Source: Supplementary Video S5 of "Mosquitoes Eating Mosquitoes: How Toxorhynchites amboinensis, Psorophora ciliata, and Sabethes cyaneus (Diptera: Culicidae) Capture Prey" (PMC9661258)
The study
The authors use high-speed filming to compare how the aquatic larvae of three predatory mosquito species attack other mosquito larvae. Sa. cyaneus is a facultative predator that also feeds on other food.

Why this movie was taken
It is one of five videos (S1-S5) of Sa. cyaneus. The printed label reads "Sabethes cyaneus strike: L3 Sabethes on L2 Aedes, 2142 frames per second, 0.5x": a third-instar predator and second-instar prey. The Aedes species is not given on the label (Ae. albopictus or Ae. aegypti in the methods); 1-4 prey larvae were placed with each predator, untethered. Single panel, natural colour, no stain or marker, in water in a small clear container; whether the view is from the side or from underneath is not stated. A mosquito larva has a head at one end and a breathing siphon at the other. "0.5x" is not explained (playback speed or magnification). No clock or scale bar.

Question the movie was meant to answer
How do the predator and prey larvae move during an encounter, and which body parts, if any, make contact?

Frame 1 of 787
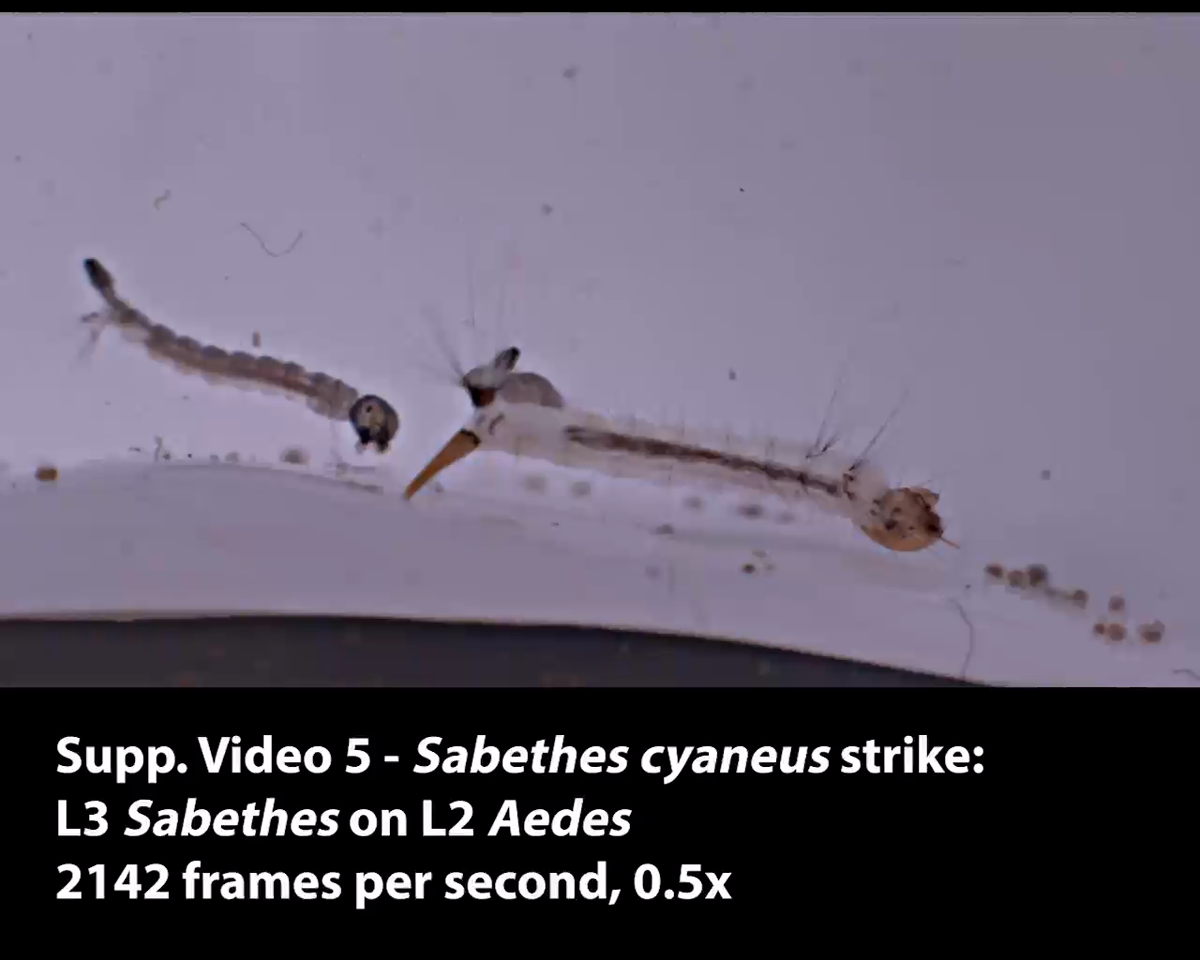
Two prey larvae share the water with a part-time predator, and both are near its tail. The third-instar *Sabethes* is the longest, palest animal, with spiny tufts. Its amber head, with a thin spine projecting from the front that is probably an antenna or mouthpart, lies at the end farthest from the prey. Its stiff, tapering siphon and the bristle fan of its anal segment lie nearest the first second-instar *Aedes*. Against the predator's tail rises a grey, rounded trunk ending in a short, dark-tipped tube, probably the hind end and siphon of a second *Aedes* whose head is out of view. Food darkens the predator's gut through its translucent body wall.

A legless larva moves by contracting longitudinal muscles on one side against its fluid-filled body, so bending serves both swimming and striking. To bring its mouthparts to prey here, the *Sabethes* would have to fold nearly double or turn around.

For now no contact is evident. The first *Aedes*, gently curved, faces the predator's siphon across a gap of about one head width, and the predator's trunk is nearly straight. The second overlaps the predator's tail, which may mean different depths rather than touch. One frame cannot say whether any of them is moving.

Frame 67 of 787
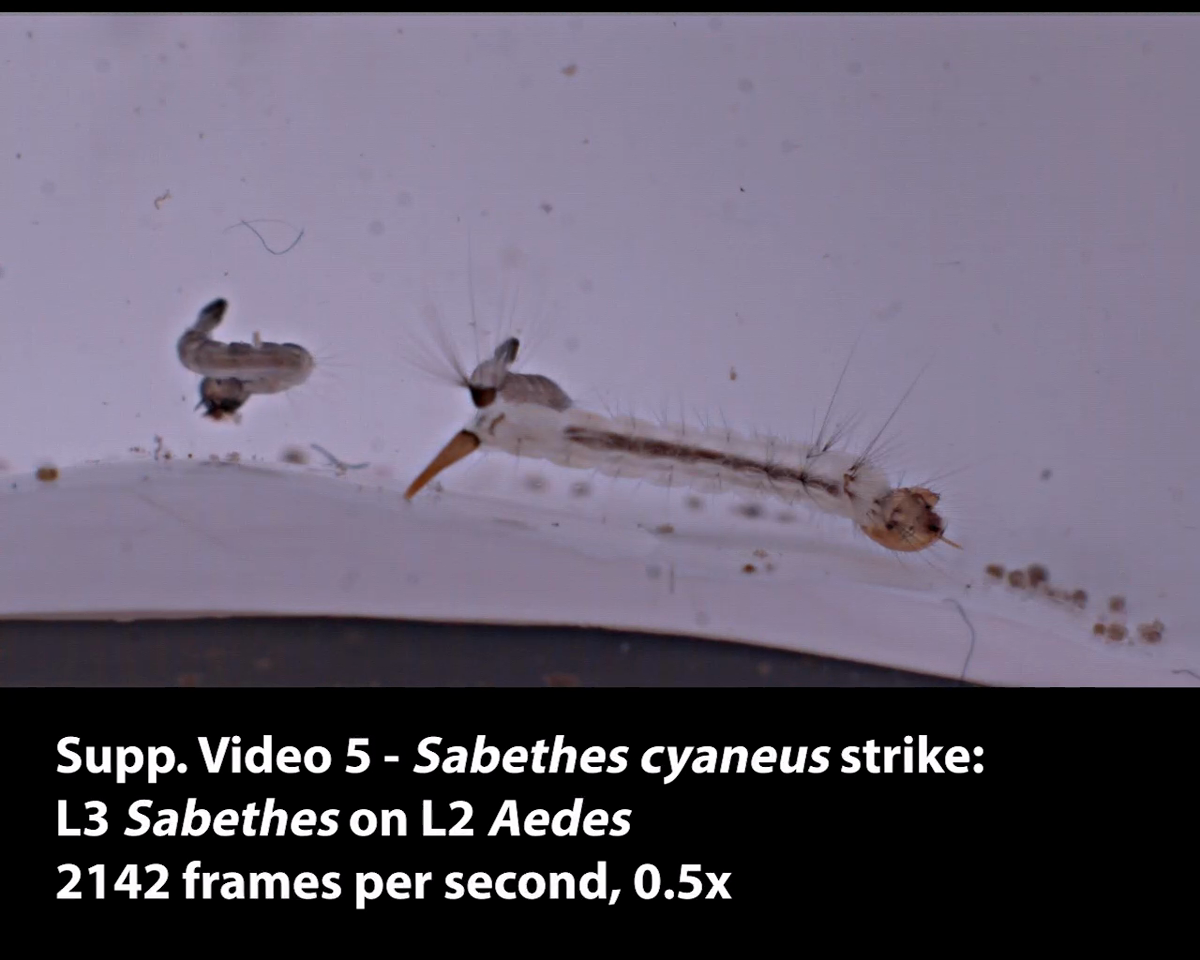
The *Aedes* makes the first move, folding its front end back on itself while the *Sabethes* holds still. The prey's head turns away from the predator's siphon, then the bend deepens and travels back from behind the head into the trunk until the head lies beneath the abdomen. The hind end curls in too, leaving a hook shape. The fold starts slowly, speeds up, then slows as it tightens. Longitudinal muscles on the concave side are probably contracting in sequence from head to tail, as in the power strokes of wriggling larvae.

Head and siphon are drawn toward each other while mid-body barely shifts, so the larva has not yet swum away, though its head is now clear of the predator. If each movie frame is one camera frame, this took about 31 milliseconds.

No predator movement or contact is visible, so a strike did not trigger the bend. The prey may have sensed the siphon or bristles, or simply begun a routine swimming stroke or turn.

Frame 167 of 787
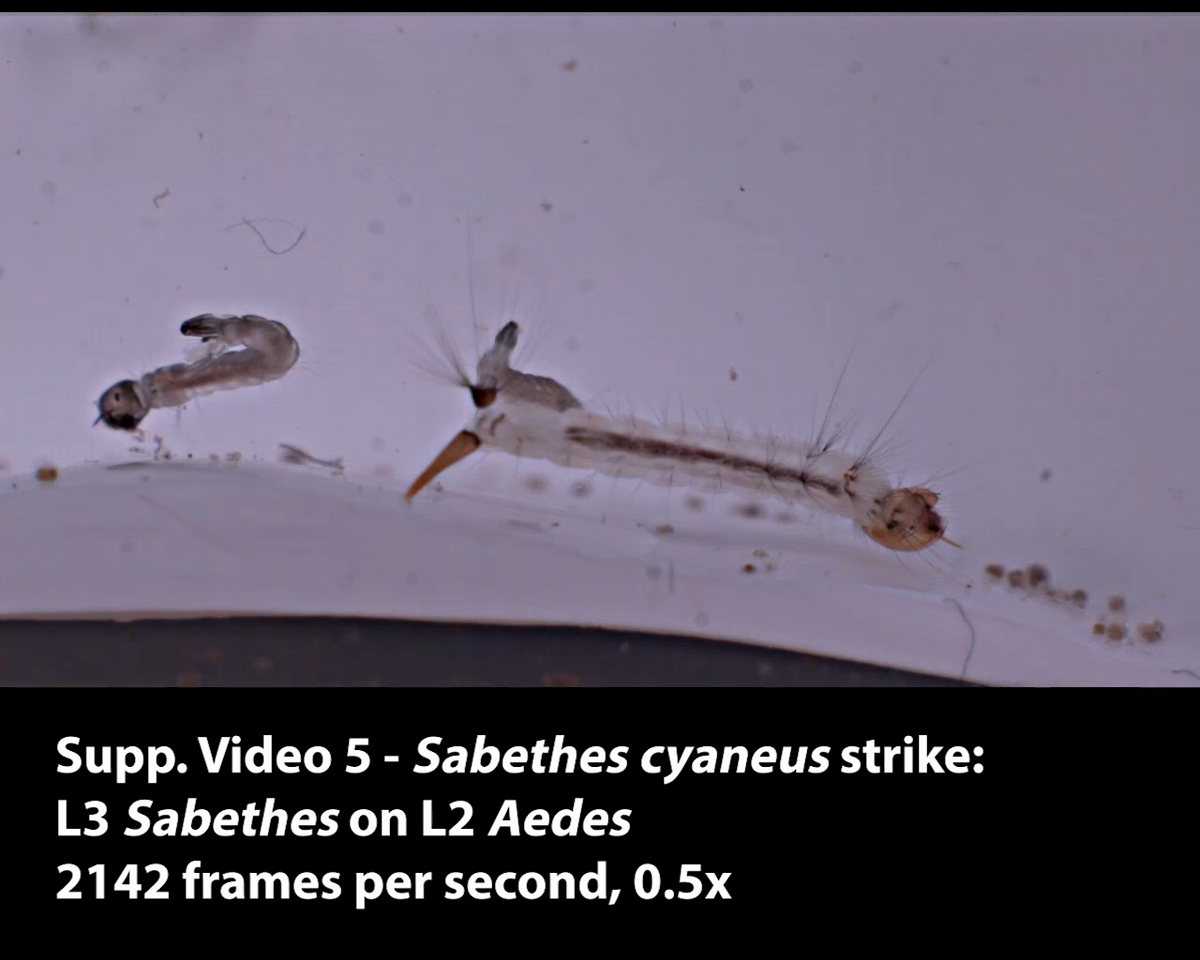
The *Aedes* turns around: its head end unfolds from the hook and extends away from the *Sabethes*, while the fold passes back into the abdomen. The bend stays almost in place as trunk segments pass through it and straighten. The siphon swings over until it points the same way as the head, leaving a hairpin near the tail. A wave of one-sided contraction is probably moving tailward as muscles ahead of it relax, so the larva reverses heading without needing a wide arc. The head moves fastest at first, then steadily slows; at one movie frame per camera frame, this took about 47 milliseconds.

The *Sabethes* holds its trunk and head still, so this turn is no response to a strike.

The second *Aedes*, beside the predator's tail, slowly raises its dark siphon while its segmented grey trunk stays against the predator's flank. It overlaps the predator's tail, but contact cannot be confirmed, and the *Sabethes* does not react to it.

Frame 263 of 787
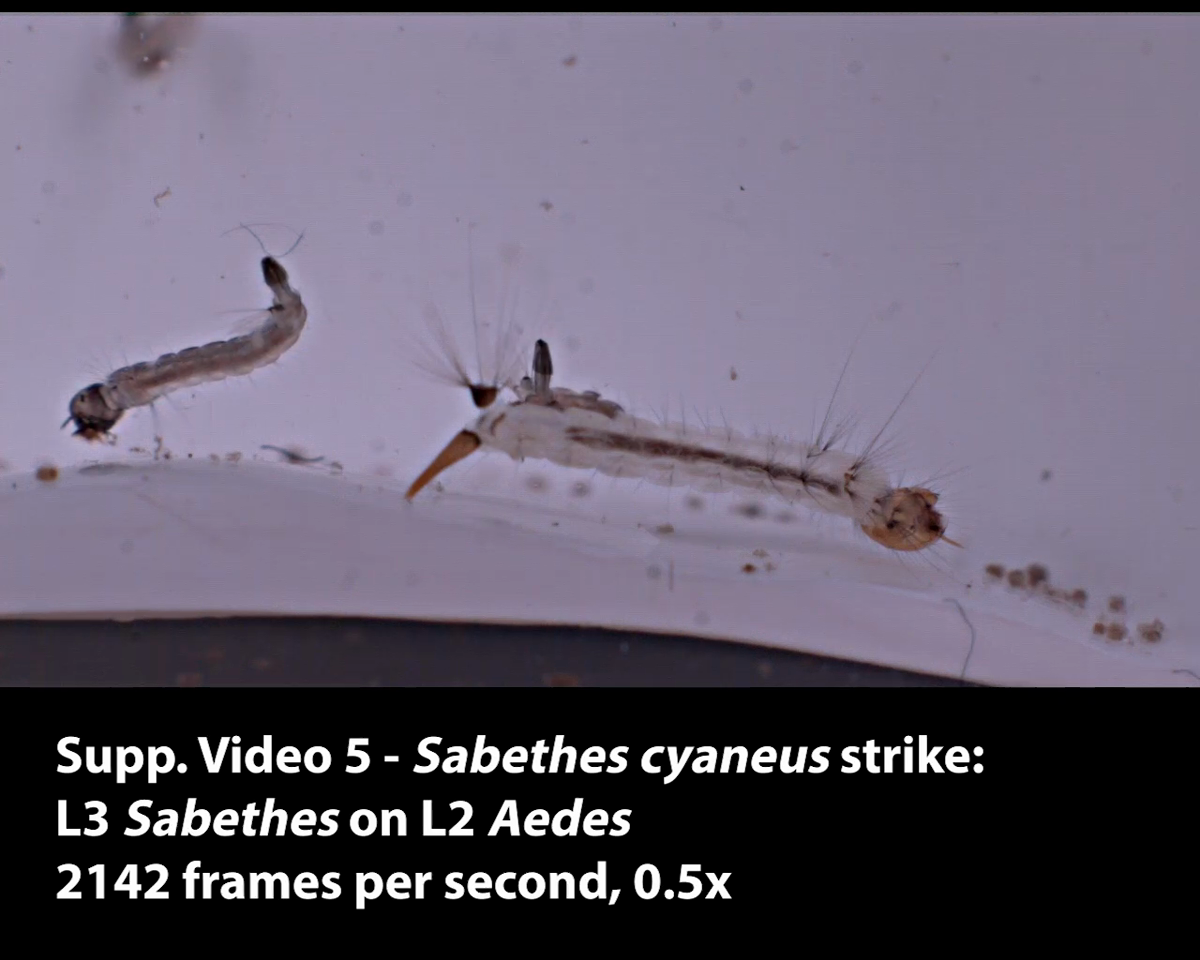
The first *Aedes* completes its turn by passing the remaining fold out through its tail. Its trunk straightens and its siphon swings steadily away from the head, while the head creeps about three-quarters of a head width farther from the *Sabethes* and then stops. Tail-end muscles on the concave side are probably relaxing as the opposite side shortens, with elastic recoil of the cuticle perhaps helping. The movement turns the larva far more than it propels it.

The second *Aedes* becomes active beside the predator's tail. It lifts its siphon upright and exposes the bristles of its anal segment, then siphon and hind trunk slide along the *Sabethes*'s body toward the predator's head, partly hidden by it. Its own head is still out of view, so this shows where its tail is going rather than which way it is heading. It could be swimming or browsing, and the overlap could reflect different depths rather than touch.

The *Sabethes* keeps its head and trunk still, so nearby movement has not triggered a visible strike. A blurred dark body entering beyond the first *Aedes* may be another larva.

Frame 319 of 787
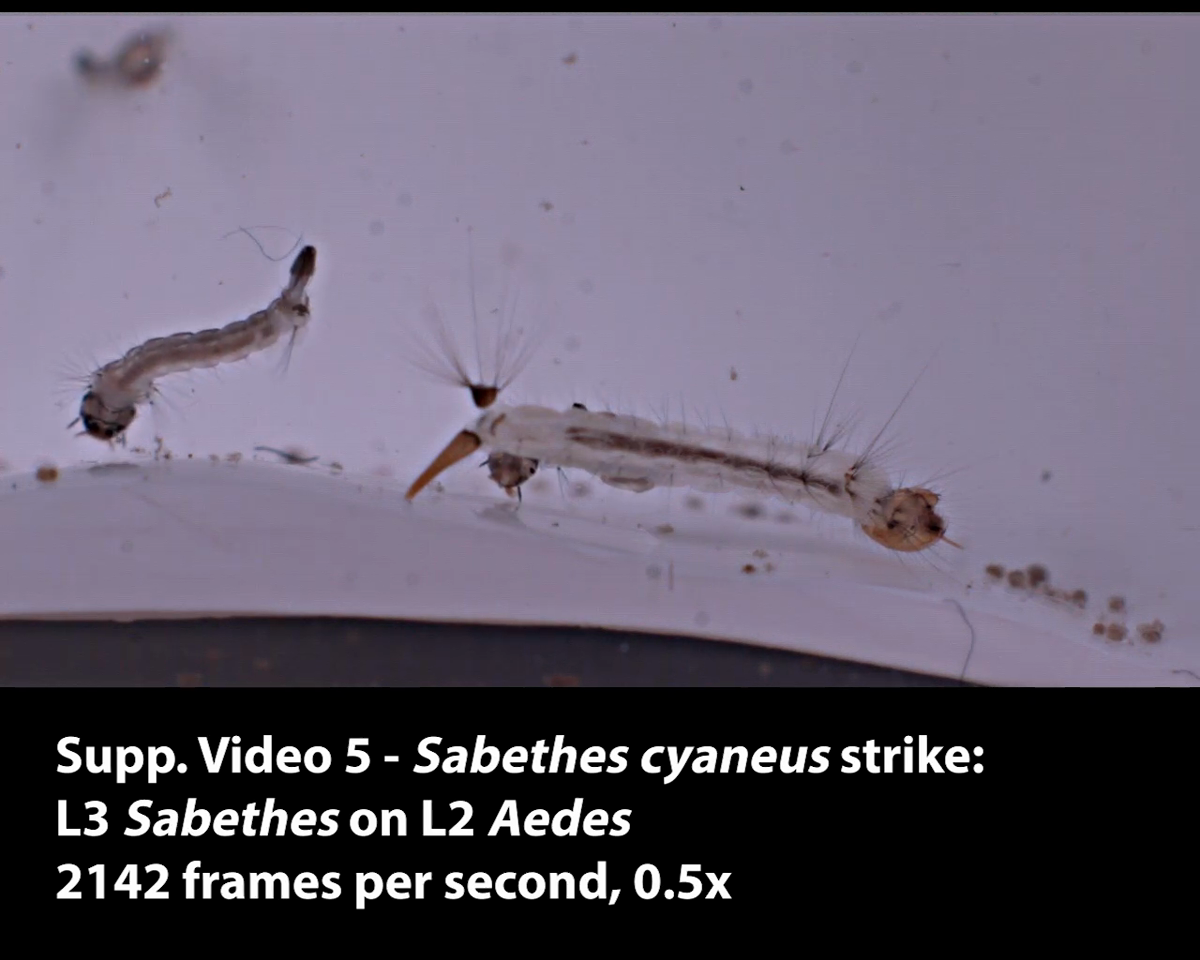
The second *Aedes* is probably folding into a U behind the *Sabethes*. Its head emerges near the base of the predator's siphon and keeps extending out, while its own siphon sinks from view along the opposite flank and a pale bulge, probably its mid-trunk, shows below the predator's abdomen. The predator's intact outline places this larva deeper, so overlap still does not prove touch. Its head lies near the predator's tail, and its hind end is what has slid toward the predator's mouthparts.

The first *Aedes* starts a new bend. Its siphon keeps swinging out as the tail fold fades, then late in the interval its head curls toward the opposite side, making a shallow S. This fits alternating contraction waves, the front muscles of one side shortening before the other side's wave has left the tail.

The *Sabethes* stays still even with prey this close to its tail, either not detecting it or holding back while its mouthparts are out of reach.

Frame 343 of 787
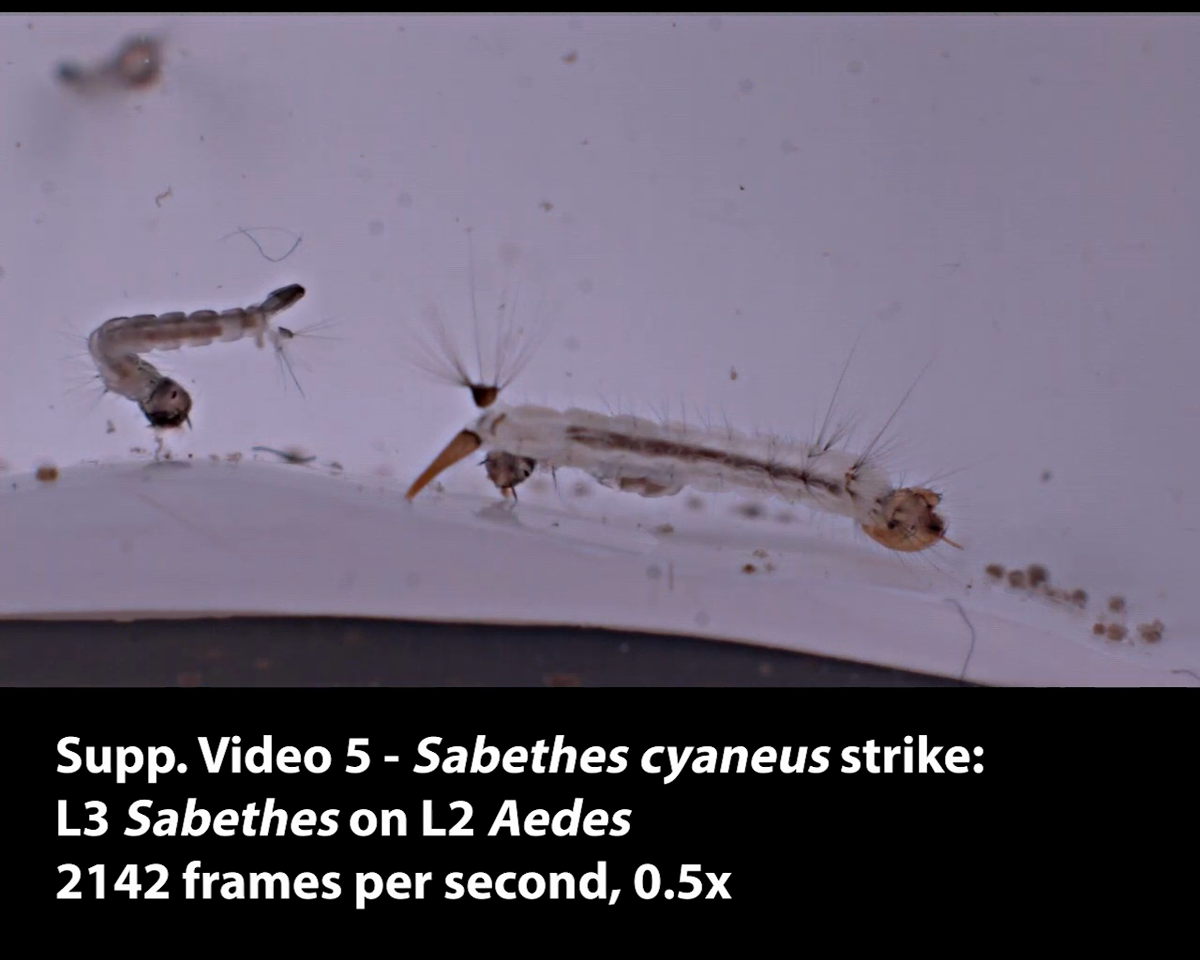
The first *Aedes* commits to a second stroke, on the opposite side from its first. The shallow S becomes a sharp fold behind the head, and the head swings back beneath the abdomen while the thorax is pushed away from it. The head starts slowly, then moves at a nearly steady pace. Meanwhile the tail bend opens and the siphon comes closer to the trunk's line, so the old wave is leaving as the new one builds. This strengthens the case for alternating left-right contractions. The interval lasts about 11 milliseconds at one movie frame per camera frame.

The stroke also turns the head back toward the predator's tail, across a wide gap. That fits routine wriggling better than a directed escape, though escape strokes can also reverse.

The second *Aedes* loses its siphon tip behind the *Sabethes* as its pale mid-trunk bulges farther out below, supporting the U-fold. Its head barely moves. The *Sabethes* shows no strike.

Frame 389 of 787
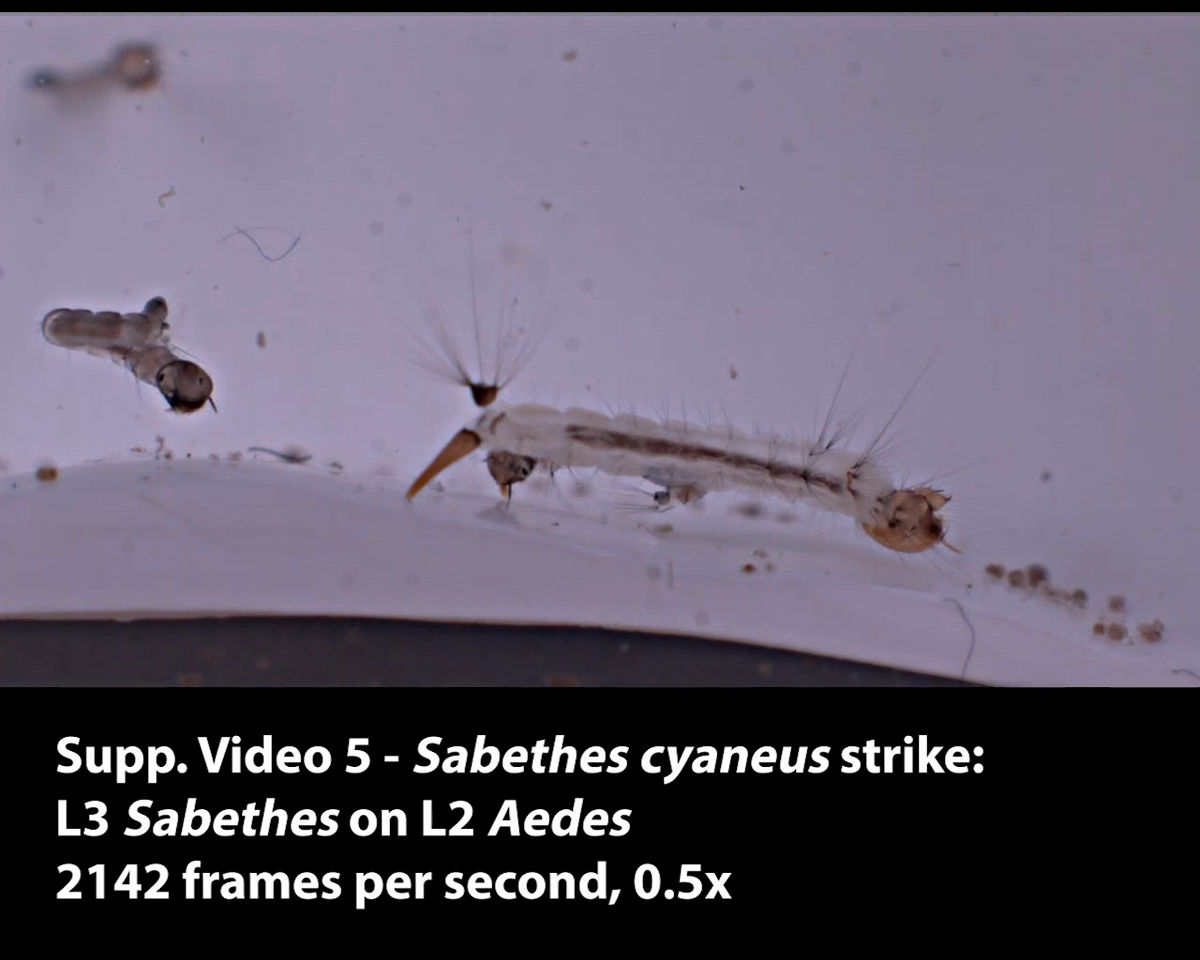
The first *Aedes* drives its second stroke tailward, closing into a hairpin: the part in front of the bend lengthens and the part behind shortens as the siphon is drawn away from the *Sabethes*. The head moves first, then nearly stops, while the bend keeps sliding back for about 21 milliseconds at one movie frame per camera frame. This fits contraction passing along one side from front to rear, repeating the first stroke on the opposite side.

The second *Aedes* swings its tail end into view below the predator's mid-abdomen: a dark tip, its anal segment or siphon seen nearly end-on, with a fan of long bristles that points back toward its own head. Its pale bend shifts toward the predator's head. This strengthens the U-fold. Its head barely moves, so only the hind end is being carried forward along the predator's body, closer to the mouthparts.

The *Sabethes* holds still through both bends, so neither looks like a reaction to a strike. The blurred body farther off straightens and extends, supporting a third larva.

